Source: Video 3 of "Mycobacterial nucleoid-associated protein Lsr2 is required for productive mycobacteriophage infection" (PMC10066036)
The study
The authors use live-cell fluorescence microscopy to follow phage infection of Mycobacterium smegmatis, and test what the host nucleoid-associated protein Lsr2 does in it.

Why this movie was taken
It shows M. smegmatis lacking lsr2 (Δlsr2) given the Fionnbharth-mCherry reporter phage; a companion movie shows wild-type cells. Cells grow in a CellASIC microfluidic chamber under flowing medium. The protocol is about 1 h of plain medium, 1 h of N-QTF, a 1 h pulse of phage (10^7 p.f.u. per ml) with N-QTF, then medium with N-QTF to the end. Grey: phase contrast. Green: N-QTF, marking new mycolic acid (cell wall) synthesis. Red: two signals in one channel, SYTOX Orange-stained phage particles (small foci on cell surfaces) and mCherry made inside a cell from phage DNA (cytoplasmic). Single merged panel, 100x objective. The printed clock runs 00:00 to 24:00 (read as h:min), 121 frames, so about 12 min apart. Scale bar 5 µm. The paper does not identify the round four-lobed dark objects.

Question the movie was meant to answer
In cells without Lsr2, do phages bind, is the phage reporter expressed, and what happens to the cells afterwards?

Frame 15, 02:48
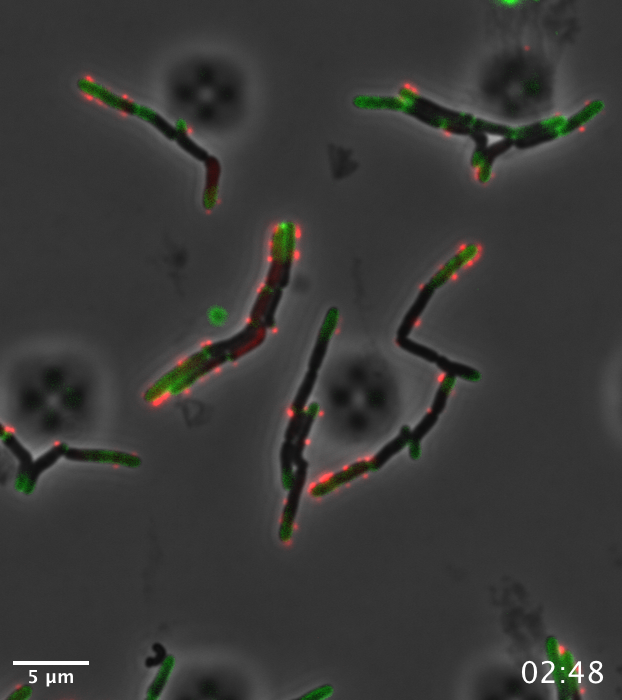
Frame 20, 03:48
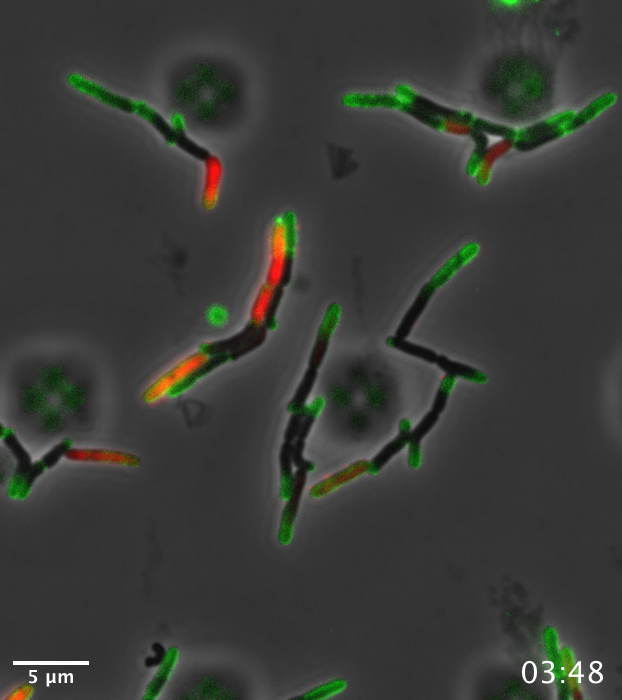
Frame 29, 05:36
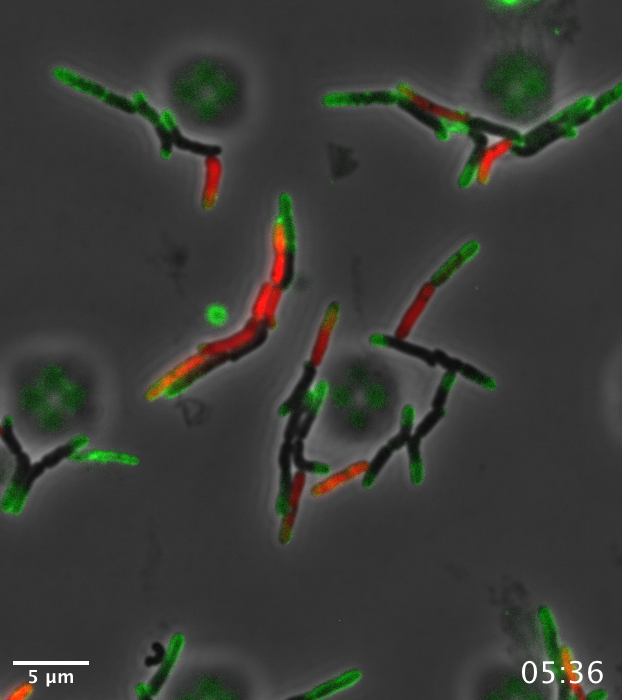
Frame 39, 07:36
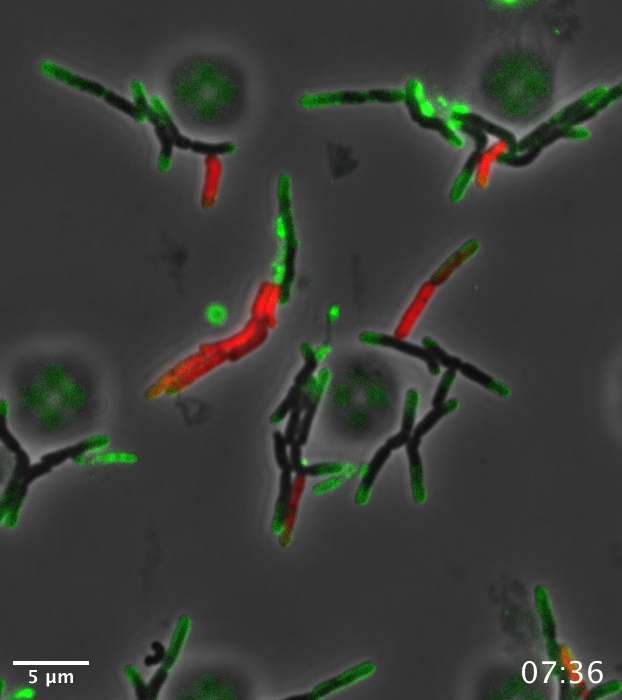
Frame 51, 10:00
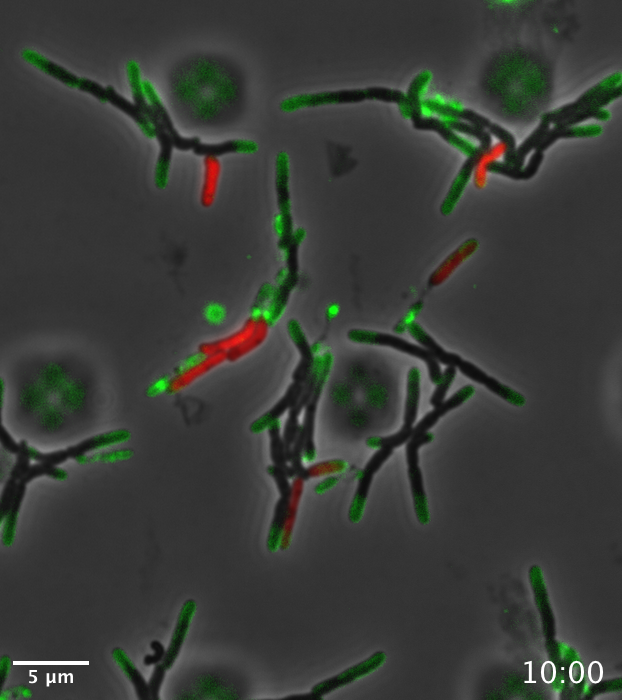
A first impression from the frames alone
One infected cell holds strong mCherry for over 20 hours without growing or bursting. Seen: the cell turns positive by about 02:48, stays about 3.9 µm long and is still bright and intact at 24:00, while comparably bright cells ruptured by 16:12 and 21:24. The notes record slowly climbing mCherry until about 21:36. Its sister grows into a large cluster. Inference: the envelope still holds protein, and net reporter accumulation suggests that metabolism continued for many hours. Lysis or particle assembly may have failed, the infection may be aborted with growth already shut down, or this is the tail of a broad lysis-time distribution. One cell cannot separate these.

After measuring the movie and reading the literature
One infected cell stays unburst for 21 hours
In bacteria lacking the protein Lsr2, one of 19 phage-infected cells or cell segments scored stopped growing and stayed bright and intact for at least 21 hours while the other 18 burst, and nothing available shows whether it is a distinct fate or only the slowest of a widely spread group.

What cannot be said comes first: no viability dye, capsid label, replicate field or recording past 24 h is available, so the cause of this cell's survival is untested.

A phage normally ends infection by bursting its host. In this one field of Mycobacterium smegmatis without Lsr2, 18 of 19 first-wave red cells or segments burst. One does not: it turns red with phage-encoded mCherry at 02:48 and is intact at 24:00, at least 21.2 h later, beside a sister lineage that grows into a large cluster. It does not elongate (3.3-3.5 µm throughout), and the green label of new wall fades from its pole by about 11 h.

The reported slow climb of mCherry does not hold as read. Jumps at frames 69, 77 and 88 are shared with other cells, and much of the cell saturates from about 13:48. The authors matched brightness between frames, which may be the cause. After correction there is a partly stepwise rise between about 10 and 13 h and none later. Twenty hours of metabolism is not shown.

Is it a special fate? All red losses were viewed and are bursts. They come later in the mutant field: median clock time 8.2 h against 6.1 h in wild type (19 and 22, p=0.013; 0.023 without this cell). After 08:00, 10/19 are still red against 2/22. Two wild-type cells also waited until 14-16 h, and arrested growth is shared with cells that later burst. If this cell belongs to the tail, one so late is expected in roughly a third of such fields; if the tail is fitted without it, in about 7%. Against a common trapped state, the low-magnification movie shows no mutant site red for even 15 h, though moving or dim cells could be missed. The extreme of delayed or failed lysis is the best reading; a separate state or a sealed dead sac remains possible.

The paper prints this cell: it is bright red in the 24:00 panel of Fig. 3c. The passages read do not discuss it, and no figure viewed times lysis cell by cell. Assembly defects in this strain are reported (Fig. 4), but first-burst phage release is not reduced, which speaks against a simple link from poor assembly to late lysis. Delayed lysis in a holin-deleted mycobacteriophage and variable lysis in lambda are known. What is new is small: one cell, and a later loss of red in one field that needs replication.

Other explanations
1) Separate non-lysing or abortive state (about 25%). For: early stop of growth and wall label, no burst, outlier if left out of the tail fit. Against: n=1; growth arrest is shared with cells that later burst; S6 shows 0 sites. Needs a membrane-potential dye and longer recording: not run. 2) Inert sealed sac of mCherry, dead by about 04:00-10:00 (about 10%, overlaps 1). For: no growth, green lost while other long-lived red cells kept some, no step-corrected rise after about 13 h. Against: the partly stepwise rise between about 10 and 13 h. 3) Accumulation as proof of metabolism for 20 h: not supported. 4) Mistracked or replaced cell (<2%): continuous frames. 5) Lysis-defective phage or host mutation (about 3%): not tested.

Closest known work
Nearest: PMC10066036 (source, opened): pictures this cell and states reduced lysis; it does not remark on the cell or, in the parts read, time lysis per cell. PMC7232613 (opened): holin-deleted mycobacteriophage D29 lyses M. smegmatis late, latent period 30 min longer, hosts viable longer; phage defect, bulk assay. PMC3166277 (opened): phage lambda lysis times vary between cells, more so with weak late-promoter activity or slow host growth; E. coli, minutes rather than a day. PMC13484751 (opened, abstract and summary only): D29 infection is heterogeneous and asynchronous in single cells. Search results only: PMC9113562 (abortive D29 infection), PMC11139207 (lsr2 loss reduces adsorption). Left as new: one cell unburst for at least 21 h, and later red loss in one Δlsr2 field than in one wild-type field.

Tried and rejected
Late brightness as protein synthesis: rejected, shared jumps and saturation. Growth: only a late 2 px rise with saturation. Mistracking: excluded. Wild-type 24 h survivors: the red cells at 24:00 in S2 are late infections from about frames 108-116. S6 persistence, which went against a common trapped state: 0 sites of 20 h on either side; sites of 10 h or more were 7 on the Δlsr2 side and 87 on the wild-type side, the latter mostly spreading plaques and not single cells. Red duration as the main statistic: demoted, because onset is contaminated by stained phage in several events; loss clock time used instead, and its difference is weaker (p=0.013 against 0.003). The field-wide ratio test at frames 77 and 88 had too few cells and does not count. One S6 tracking run returned nothing. The tail chance printed in a check used 8 cells; the report uses the actual 10 and 9.

